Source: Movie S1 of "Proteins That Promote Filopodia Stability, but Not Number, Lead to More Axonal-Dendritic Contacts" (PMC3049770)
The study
The authors film cultured rat hippocampal neurons (from embryonic day 18/19 pups) to ask how dendritic filopodia, which are thin, headless protrusions, relate to contact with axons and to synapse formation. In other experiments they express proteins that may alter filopodia; this movie shows neurons expressing GFP alone.

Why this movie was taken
It is part of the basic description of how filopodia and axons behave in GFP-expressing cells. Two sets of neurons were labelled separately: GFP (green) fills one neuron and shows its dendrite and filopodia; DsRed (red) fills another neuron and shows its axon. Both are fills that show cell shape, not synapse markers or activity sensors. Single panel, widefield fluorescence, 63x objective, one focal plane, live at 37°C. One image per minute; the printed clock runs from 0 to 42 min. A white arrowhead is drawn on the frames; the caption does not explain it. The exact culture age and scale are not given.

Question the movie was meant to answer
How do dendritic filopodia behave relative to a neighbouring axon over time, and what happens to any contacts between them?

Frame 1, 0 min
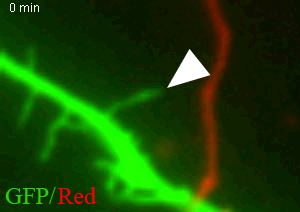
A young hippocampal neuron is sampling its surroundings with dendritic filopodia, and one of them extends toward another neuron's axon without having reached it. GFP fills the dendrite, whose thick shaft carries several thin protrusions on both sides, at least one apparently branched. None has an obvious bulbous head, so they look like filopodia rather than mature spines. From other work, filopodia are built on actin filaments: polymerization near the tip pushes the membrane out, while retrograde flow and disassembly pull it back, so length can change within minutes. This motility lets a dendrite search for presynaptic partners, and some contacts are later stabilized by adhesion molecules and may become synapses.

The DsRed-filled axon runs past the dendrite and overlaps the shaft where the two converge, although a single widefield plane cannot show whether the membranes touch there. The filopodium marked by the arrowhead ends in the open space between dendrite and axon, with a clear gap of unlabelled space beyond its faint tip. The movie now tests whether it crosses that gap, whether the axon moves too, and whether any contact lasts. One frame cannot tell whether the filopodium is growing, retracting or pausing, and neither fill reports synaptic proteins.

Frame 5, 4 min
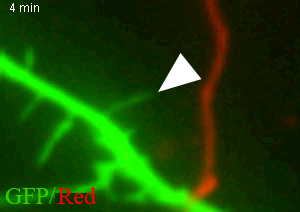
The dendrite is remodelling its filopodia minute by minute, but the one facing the axon makes no headway. It held roughly steady for about three minutes, then by 4 min its visible tip had drawn back slightly toward the shaft, widening the gap. Actin disassembly and retrograde flow probably outpaced polymerization at the tip, although it also dimmed, so a tilt out of the single focal plane could exaggerate the shortening.

On the side away from the axon, filopodia turn over faster. A side branch vanished by 2 min, and a neighbouring filopodium reached outward and then shortened again. The broad, sheet-like base nearer the axon crossing sent out a long process by 3 min; at 4 min a long process leaves from a different point on that base, through either repositioning or replacement. The axon barely changes course, so the motility here is mainly dendritic, and growth is not visibly biased toward this axon.

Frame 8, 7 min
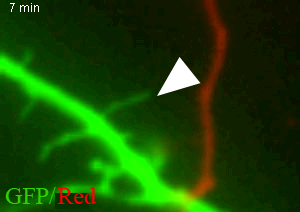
The axon-facing filopodium has paused: its retraction did not continue, and its tip holds about the same distance from the axon through 7 min. Actin assembly and disassembly are probably near balance, with no contact visibly holding the tip.

The dendrite keeps reshaping elsewhere. A broadened stretch of shaft shifts away from the crossing by 6 min, then slims, probably through local membrane ruffling or cytoplasm redistribution. On the side away from the axon, a filopodium bends into an arc as its base shifts along the shaft while its tip stays nearly in place, perhaps because the tip adheres to the substrate. The sheet-like base resolves into a thin fork by 5 min, and one arm has a rounded end at 7 min, which alone does not make it a spine.

At 7 min a new protrusion appears on the axon-facing side, near the crossing. It overlaps a faint DsRed spot already present earlier, but blur in this single plane leaves contact unproven.

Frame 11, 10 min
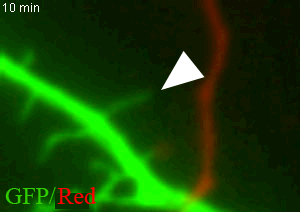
The dendrite is probing the axon side with short-lived filopodia, and none reaches the main axon. The broad protrusion that overlapped the faint DsRed spot at 7 min is gone by 8 min while the spot remains, so any touch there was not stabilized. As it disappears, a small stub farther from the crossing becomes a straight filopodium within a minute. It may be a fresh extension or the same membrane repositioned. It stops short of the axon, shortens and fades by 9 min, and by 10 min only a short nub remains near the spot. A burst of actin polymerization followed by disassembly and retrograde flow would explain this cycle.

The arrowhead filopodium keeps its length and gap, so this longer-lived protrusion persists without visible axonal contact. Its dimming at 10 min is probably focus drift, since the axon blurs too.

On the opposite side, the fork arm loses its rounded end by 8 min and curves outward by 9 min, which favours a motile filopodium over a stable spine head.

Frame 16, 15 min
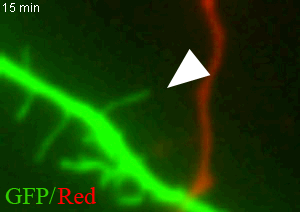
The dendrite keeps turning over filopodia while the arrowhead one stays paused, its length and gap to the axon essentially unchanged. Farther from the crossing, a short filopodium lengthens rapidly from 10 min and runs out of view by 13 min, then is reduced to a faint stub between 14 and 15 min. This fits a surge of actin polymerization followed by rapid withdrawal, although tilting out of focus could contribute.

The axon keeps its course but briefly gathers DsRed: its slight widening facing the arrowhead filopodium brightens by about a third at 12 min and is back to its earlier level by 13 min, with no filopodium near it. Similar spots lit up farther along at 1 and 8 min. Cytoplasm or a transported organelle probably passed through, so such brightening needs no dendritic contact.

On the side away from the axon, the arched filopodium straightens by 14 min as its base shifts along the shaft and its tip barely moves, strengthening the case for an adherent tip. Nearer the crossing, the fork arms form a loop that opens by 15 min. At 14 min GFP briefly overlaps the axon's bend beside the crossing, then is gone, and the nub near the DsRed spot also disappears, so neither site shows a lasting contact.

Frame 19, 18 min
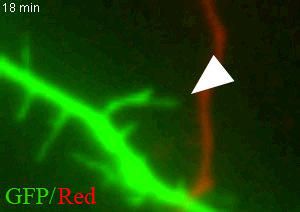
The paused filopodium has resumed exploring, sending a new branch toward the axon. Its original tip held position through 17 min. By 18 min a thin, dimmer process leaves it just short of that tip and extends almost straight at the axon, more than halving the gap but still not touching. Both tips remain visible, so this is branching rather than simple elongation. A new burst of actin polymerization from the existing filopodium probably drives it, although a process swinging into focus is possible. The axon holds its course, so the dendrite closes the distance; one directed branch does not prove attraction by an axonal cue.

A second short filopodium also appears on the axon-facing side by 18 min. Meanwhile, the shaft's swelling shifts toward the crossing, consistent with moving cytoplasm or membrane. On the opposite side, the loop and fork merge into a broad sheet by 17 min, from which thin filopodia emerge, suggesting that sheet and filopodial forms interconvert.

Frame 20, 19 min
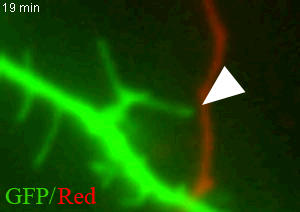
The dendrite is now pushing its new branch almost onto the axon while branching in other directions too. Within a minute the thin branch closes most of the remaining gap, leaving a narrow unlabelled strip between its slightly fuller tip and the axon, so contact is still not shown. Continued actin polymerization at the tip probably drives this, and the axon shows no clear shift to meet it.

From the same filopodium, a second long, thin branch now reaches away from the axon. Its equally fast appearance suggests a general burst of protrusion rather than growth steered only by an axonal cue, although swinging into focus could contribute. The original tip is reduced to a short stub, and the filopodium's base broadens as the shaft's swelling near the crossing slims, perhaps because cytoplasm and membrane redistribute.

The short axon-facing filopodium seen at 18 min is gone, and on the opposite side the sheet breaks into short stubs, so turnover continues along the dendrite.

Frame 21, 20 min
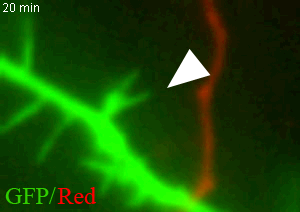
The dendrite has abandoned its approach: within one minute, the branch that nearly reached the axon withdraws, reopening a wide gap. No lasting adhesion held it, though a brief touch between frames cannot be excluded. Rapid actin disassembly and retrograde flow outpacing tip assembly would explain the collapse, although loss of focus may contribute.

The long branch pointing away is also gone, leaving the filopodium as a short fork. One prong ends almost exactly where the original tip lay before branching, so that older tip may have outlasted its newer branch. The other prong is either new or the away-pointing branch, shortened and swung toward the axon.

Elsewhere growth continues. Farther from the crossing, a faint axon-side stub becomes a long filopodium, and a process on the opposite side lengthens, so the withdrawal is local rather than a dendrite-wide arrest. The filopodium's base narrows as the adjacent shaft toward the crossing thickens, consistent with cytoplasm moving back. The axon holds its course, but its widening beside the failed approach bulges and brightens slightly. The same stretch brightened at 12 min with no filopodium near it, so this need not be a response to the branch.

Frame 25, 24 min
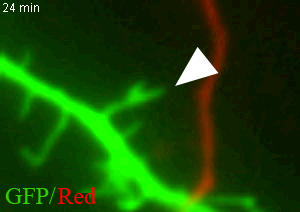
The dendrite is making a second, slower approach to the axon. The fork loses its outer prong by 21 min, and the remaining filopodium holds its length until 22 min. By 23 min it has extended, recovering roughly a third of the gap, and then it pauses without visible contact. Its base thins while a swelling appears partway along and moves outward. At 24 min a short side branch sprouts from that swelling, so membrane and actin-rich cytoplasm have probably shifted distally to seed a new branch point. The swelling lies behind the tip, so it is not evidence of a spine head.

Between this filopodium and the crossing, a small bump at 23 min becomes a second axon-facing filopodium. Elsewhere, the long filopodium farther from the crossing collapses to a stub by 21 min, another hooks at its tip by 24 min, and the sheet opens into a loop. A blunt-ended process now extends past the crossing, where contact cannot be resolved. The axon's small side bulge flattens, but its course holds.

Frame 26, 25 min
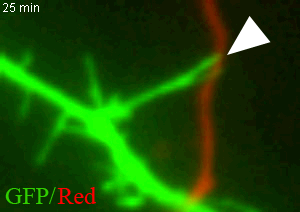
The dendrite has reached the axon: in one minute the arrowhead filopodium roughly doubles in length, and its tip now overlaps the DsRed-filled axon for the first time. The axon keeps its course, so dendritic growth closed the gap. A surge of actin polymerization at the tip probably drove it. Just short of the axon the filopodium thickens and a fainter second prong seems to diverge, overlapping the axon slightly farther along, perhaps because the tip is splitting or spreading on the axon. Overlap in one plane makes contact likely but not proven, and says nothing yet about adhesion or a synapse.

The filopodium's base also swells into a broad, spiky mound, and a long, thin filopodium rises beside it pointing away from the axon. As at 19 min, this looks like a local burst of protrusion rather than purely axon-directed growth. Meanwhile the second axon-facing filopodium disappears, the hooked one straightens, and the process beyond the crossing fades.

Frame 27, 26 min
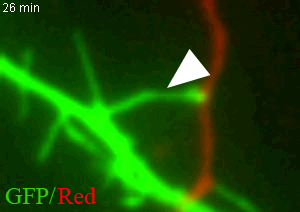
The dendrite keeps its filopodium against the axon, but the meeting point moves along the axon toward the crossing. The distal filopodium swings and bends instead of collapsing, unlike the withdrawal at 20 min, and the tip still overlaps the near edge of the DsRed fill. It may have slid along the axon, or the fainter prong seen at 25 min may have taken over as the first let go. A release and new touch within the minute is also possible, so the bond is not yet a fixed adhesion.

The tip is now blunt and bright, while the swelling behind it and the spiky mound at its base have gone. Cytoplasm has probably moved outward or the tip has spread against the axon; GFP cannot show synaptic proteins, so this is not yet a spine head.

The axon largely holds its course. The away-pointing filopodium lengthens, and the process beyond the crossing reappears, so protrusion continues without axonal contact too.

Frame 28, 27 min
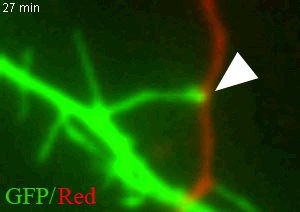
Neither cell visibly changes, and this interval probably cannot be read as a minute of stable contact. The filopodium's blunt tip still overlaps the near edge of the DsRed-filled axon at the same point, but every other filopodium, the shaft and the axon also match the previous frame down to the fine background texture. This dendrite has reshaped some protrusion in nearly every minute so far, so a simultaneous, complete standstill is unlikely; the same image was probably repeated while the arrowhead was moved to the axon's far side, now pointing at the meeting site.

The contact seen at 26 min therefore remains likely but untested. Whether adhesion is beginning to hold the tip depends on whether it stays at this spot on the axon while neighbouring filopodia resume turning over.

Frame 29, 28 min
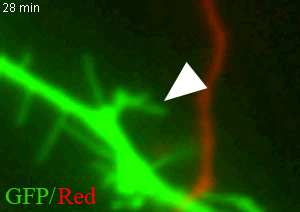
The dendrite has let go of the axon: between 26 and 28 min the arrowhead filopodium loses about two-fifths of its length, and unlabelled space again separates its tip from the DsRed fill. Only the images at 25 and 26 min show overlap independently, so the contact lasted less than four minutes and may have been two brief touches. Any adhesion was too weak to hold the tip. Actin disassembly and retrograde flow probably outpaced assembly. The axon is not visibly dragged along, which suggests easy release rather than a strong tether.

The filopodium does not vanish. Its base thickens into a knobby mound and its end splits into two short prongs, probably as retracting membrane and cytoplasm gather there. The blunt tip at 26 min was therefore not a stable spine head.

The away-pointing filopodium also shortens, but a faint new one nearer the crossing extends almost to the axon, and the shaft there spreads on the opposite side. Exploration continues after the contact fails.

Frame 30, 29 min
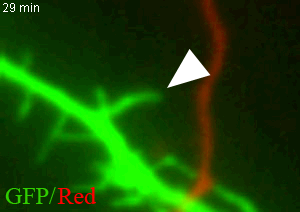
The dendrite does not rebuild the lost contact at once; instead it consolidates the released filopodium into a single process. The two prongs and knobby mound seen at 28 min give way to a smooth, arched filopodium, whose tip stops about as far from the axon as before. Either one prong lengthened slightly as the other withdrew, or the longer one swung alongside its neighbour; the fast retraction has stopped, so actin assembly and disassembly are probably closer to balance.

Exploration shifts toward the crossing. The faint, straight filopodium there now appears as a sharply bent process, its far end reaching or nearly reaching the axon just before its bend. Its tip may have caught on the axon or substrate while the base kept moving, but contact is unproven. The away-pointing filopodium shortens by more than a third.

On the opposite side, a neighbouring filopodium has been linked to the shaft by a thin process since 25 min; the link now joins it about halfway along instead of near its base. A contact between sister filopodia sliding outward would explain this, although a replaced branch is possible. In other hippocampal cultures, dendritic filopodia make such transient contacts with each other (PMC3788765). The axon holds its course.

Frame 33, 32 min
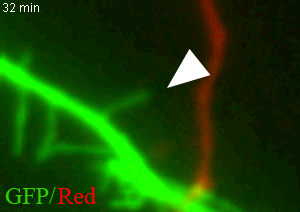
The dendrite makes and loses a second, bolder contact with the axon, this time from the swollen shaft near the crossing. By 30 min the bent process has given way to a faint, fan-like protrusion whose thin extension reaches the axon's edge. At 31 min a thick, straight filopodium overlaps the axon nearer the crossing and fades just beyond it, so the axon did not stop its growth. By 32 min it is gone along its whole length. Actin-driven extension followed by rapid disassembly and retrograde flow would explain this, although the process could have lifted out of focus. Even full overlap did not visibly stabilize it, and the axon was not displaced.

The arrowhead filopodium straightens, shortens slightly and dims without renewing contact, while its away-pointing neighbour disappears by 30 min. On the opposite side, the link to the neighbouring filopodium kinks at 30 min and meets that filopodium's tip at 31 and 32 min, pulling the pair into an angle. The link has thus moved from base to tip since 25 min, as if a contact between sister filopodia slid outward, while the tip itself stays where it has been, probably stuck to the substrate. Another filopodium lengthens markedly by 32 min. GFP overlaps the axon's bend again, so that site is revisited repeatedly.

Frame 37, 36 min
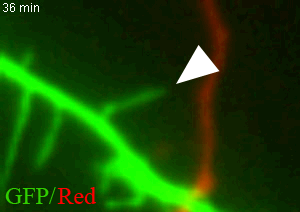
The dendrite is starting another approach to the axon after a pause. The arrowhead filopodium keeps nearly the same length through 35 min, dimming briefly at 34 min, probably through focus. Its base brightens by 35 min, and within the next minute its tip advances, closing roughly a third of the gap without contact. Renewed actin polymerization probably drives this, perhaps with cytoplasm entering from the base. The earlier failed contact has therefore not stopped this filopodium from exploring, and the axon holds its course.

On the opposite side, the bridge of the angled filopodium is gone by 33 min. The remaining process keeps its tip near the former corner while its base shifts along the shaft and back, supporting substrate anchoring there. Its neighbour lengthens by 33 min; a swelling near its base at 34 min gives way to a kink, then straightens, consistent with cytoplasm moving through it. The sheet near the crossing opens into hooked processes by 35 min. GFP overlap at the axon's bend recedes by 34 min, so that revisit was also brief.

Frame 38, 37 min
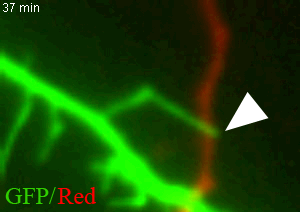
The dendrite reaches the axon again, and this time the arrowhead filopodium crosses it. Within one minute the filopodium nearly doubles in length: a thin, straight distal segment leaves a sharp bend, overlaps the DsRed fill and ends just past the axon's far edge. The bend is slightly thickened and lies short of the tip reached at 36 min. It sits instead where the tip rested through 35 min, and where the filopodium also bent at 26 min. The filopodium is probably anchored at that point, and beyond it either a new branch grew by a burst of actin polymerization, as at 18 min, or the 36-min end swung toward the crossing as it lengthened. A process swinging into focus could also contribute.

The axon keeps its course and did not halt the growing tip, so the filopodium may be passing over or under it. Overlap makes contact likely, but adhesion will show only if it outlasts the earlier contact, which ended within four minutes.

Turnover continues elsewhere: on the opposite side one filopodium kinks at a small swelling, and the sheet near the crossing sends out short, spiky processes.

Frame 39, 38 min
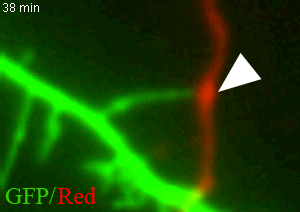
The dendrite keeps a filopodium near the axon, but its end shifts away from the crossing and no longer overlaps the DsRed fill. The sharp bend is gone: the filopodium straightens into a gentle curve that still passes through its old resting point, and its dim tip fades at or just short of the axon's near edge. The tip may have slid along the axon as tension straightened the process, or released and returned within the minute. The crossing at 37 min was therefore brief. The remaining gap is about as narrow as at 19 min and within the blur, so contact now is possible rather than shown.

The axon also changes. Facing the tip, a faint widening becomes a swelling whose DsRed signal nearly doubles, while the bulge farther along, away from the crossing, slims. Cytoplasm, perhaps with transported organelles, has probably moved along the axon and gathered here. This stretch brightened more weakly at 12 min with no filopodium near it, so the filopodium probably met a passing varicosity by chance, although contact-promoted accumulation is not excluded; DsRed cannot show a presynaptic bouton.

Elsewhere, a short axon-side stub grows and the sheet's hooked process fades.

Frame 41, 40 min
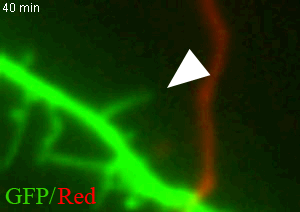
The dendrite has drawn back from the axon again: by 40 min the arrowhead filopodium has lost about two-fifths of its length, and its faint tip stops well short of the DsRed fill. The apparent hold at 39 min is not evidence of stability, because every structure matches 38 min, as in the repeated image at 27 min. The encounter seen from 37 min therefore also lasted less than four minutes. Rapid actin disassembly and retrograde flow probably drove the withdrawal, and the axon was not visibly dragged along.

The axon's bright swelling also fades to a slight widening as the filopodium leaves, so it was not a stable varicosity. Its cytoplasm or organelles probably dispersed or moved on; general dimming suggests some focus loss, and coincidence does not show that contact controlled it.

Opposite, a thin process again links the sheet to the neighbouring filopodium's tip, as at 31–32 min, so the sister-filopodium contact has probably re-formed. The next filopodium gains a bead near its base, so protrusion continues without the axon.

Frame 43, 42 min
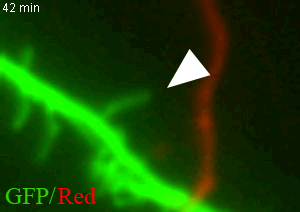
The dendrite ends the movie without a lasting contact: the arrowhead filopodium neither reattaches nor disappears, and its tip holds about the same distance from the axon through 42 min. Assembly and disassembly of actin have probably returned near balance, as in its earlier pauses. Its encounters with this axon each lasted at most a few minutes, so reaching an axon did not by itself stabilize it.

Opposite the axon, the bridge sags by 41 min as its junction brightens, then is lost by 42 min while the sheet spreads into a broad, perforated ruffle. The bridge's membrane and cytoplasm were probably drawn back into the sheet. The remaining filopodium again ends near the old corner, supporting anchorage there, and its neighbour shortens after its bead brightens.

The axon's slight widening brightens at 41 min, then a compact DsRed spot appears nearer the crossing by 42 min. Cytoplasm or a transported organelle may have moved along it, without any filopodium touching there, which weakens the idea that contact caused the swelling at 38 min.

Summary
The dendrite of a young hippocampal neuron searches its surroundings with filopodia that extend, branch, bend and withdraw within minutes, while a neighbouring axon keeps almost the same course. Actin assembly at the tips, opposed by disassembly and retrograde flow, is the known basis of such motility, but actin is not labelled here. One filopodium persists throughout. It stayed short of the axon until 17 min, sent a branch nearly to it at 18–19 min, and lost that branch by 20 min. It overlapped the axon at 25–26 min, withdrew by 28 min, crossed it at 37 min, ended at or just short of its near edge at 38 min, and had retracted by 40 min. Another filopodium from near the crossing overlapped the axon at 31 min and was gone by 32 min. Away from the axon, filopodia and a sheet-like protrusion also kept remodelling, and a thin process repeatedly linked the dendrite to one of its own filopodia. At 42 min the persistent filopodium was about as far from the axon as at the start, or slightly farther.

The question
The movie answers the question partly. Dendritic filopodia approach the axon repeatedly, and their contacts appear transient: the dendrite supplies nearly all the movement, and no filopodial contact visibly stabilizes. The key frames are 18–20 min (approach and withdrawal), 25–28 min (overlap and release), 30–32 min (a second filopodium's encounter) and 37–40 min (return and release). The images at 27 and 39 min repeat those before them, so they cannot show stable holding; each of the persistent filopodium's two encounters lasted less than four minutes. Widefield overlap in one plane does not prove membrane contact, and the fills do not report synapses. One dendrite and axon also cannot show whether growth is directed or how often contacts stabilize.

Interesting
1. The persistent filopodium returns to almost the same resting tip position after each excursion, new growth left near it at 18 min, and the filopodium bent there at 26 and 37 min. Substrate adhesion at that point, or a stable proximal actin core, may support a dynamic distal part. Confidence is moderate; image adhesion markers and F-actin turnover in three dimensions, then change the coating or inhibit formins or Arp2/3.

2. A filopodium opposite the axon keeps its tip nearly fixed for most of the movie while its base shifts along the shaft. From 25 to 32 min a thin link from the same dendrite moves along it from base to tip, and a similar link returns at 40–41 min. An adherent tip plus sliding contact between sister filopodia could explain this; such contacts occur in other hippocampal cultures, where most last an hour or more (PMC3788765). Confidence is moderate for the anchored tip and low for contact; use TIRF or interference reflection microscopy with substrate and cell–cell adhesion markers.

3. The axon brightens where the filopodium ends at 38 min, but the same stretch brightens more weakly at 12 min with no filopodium near, and other DsRed spots appear without contact at 1, 8 and 42 min. Moving cytoplasm or organelles explain all of these most simply; contact-driven accumulation is unproven. Confidence is moderate that contact is not required, and low for the cargo, because focus varies; image mitochondria or synaptic vesicles faster in z-stacks, comparing contacted with uncontacted axon.

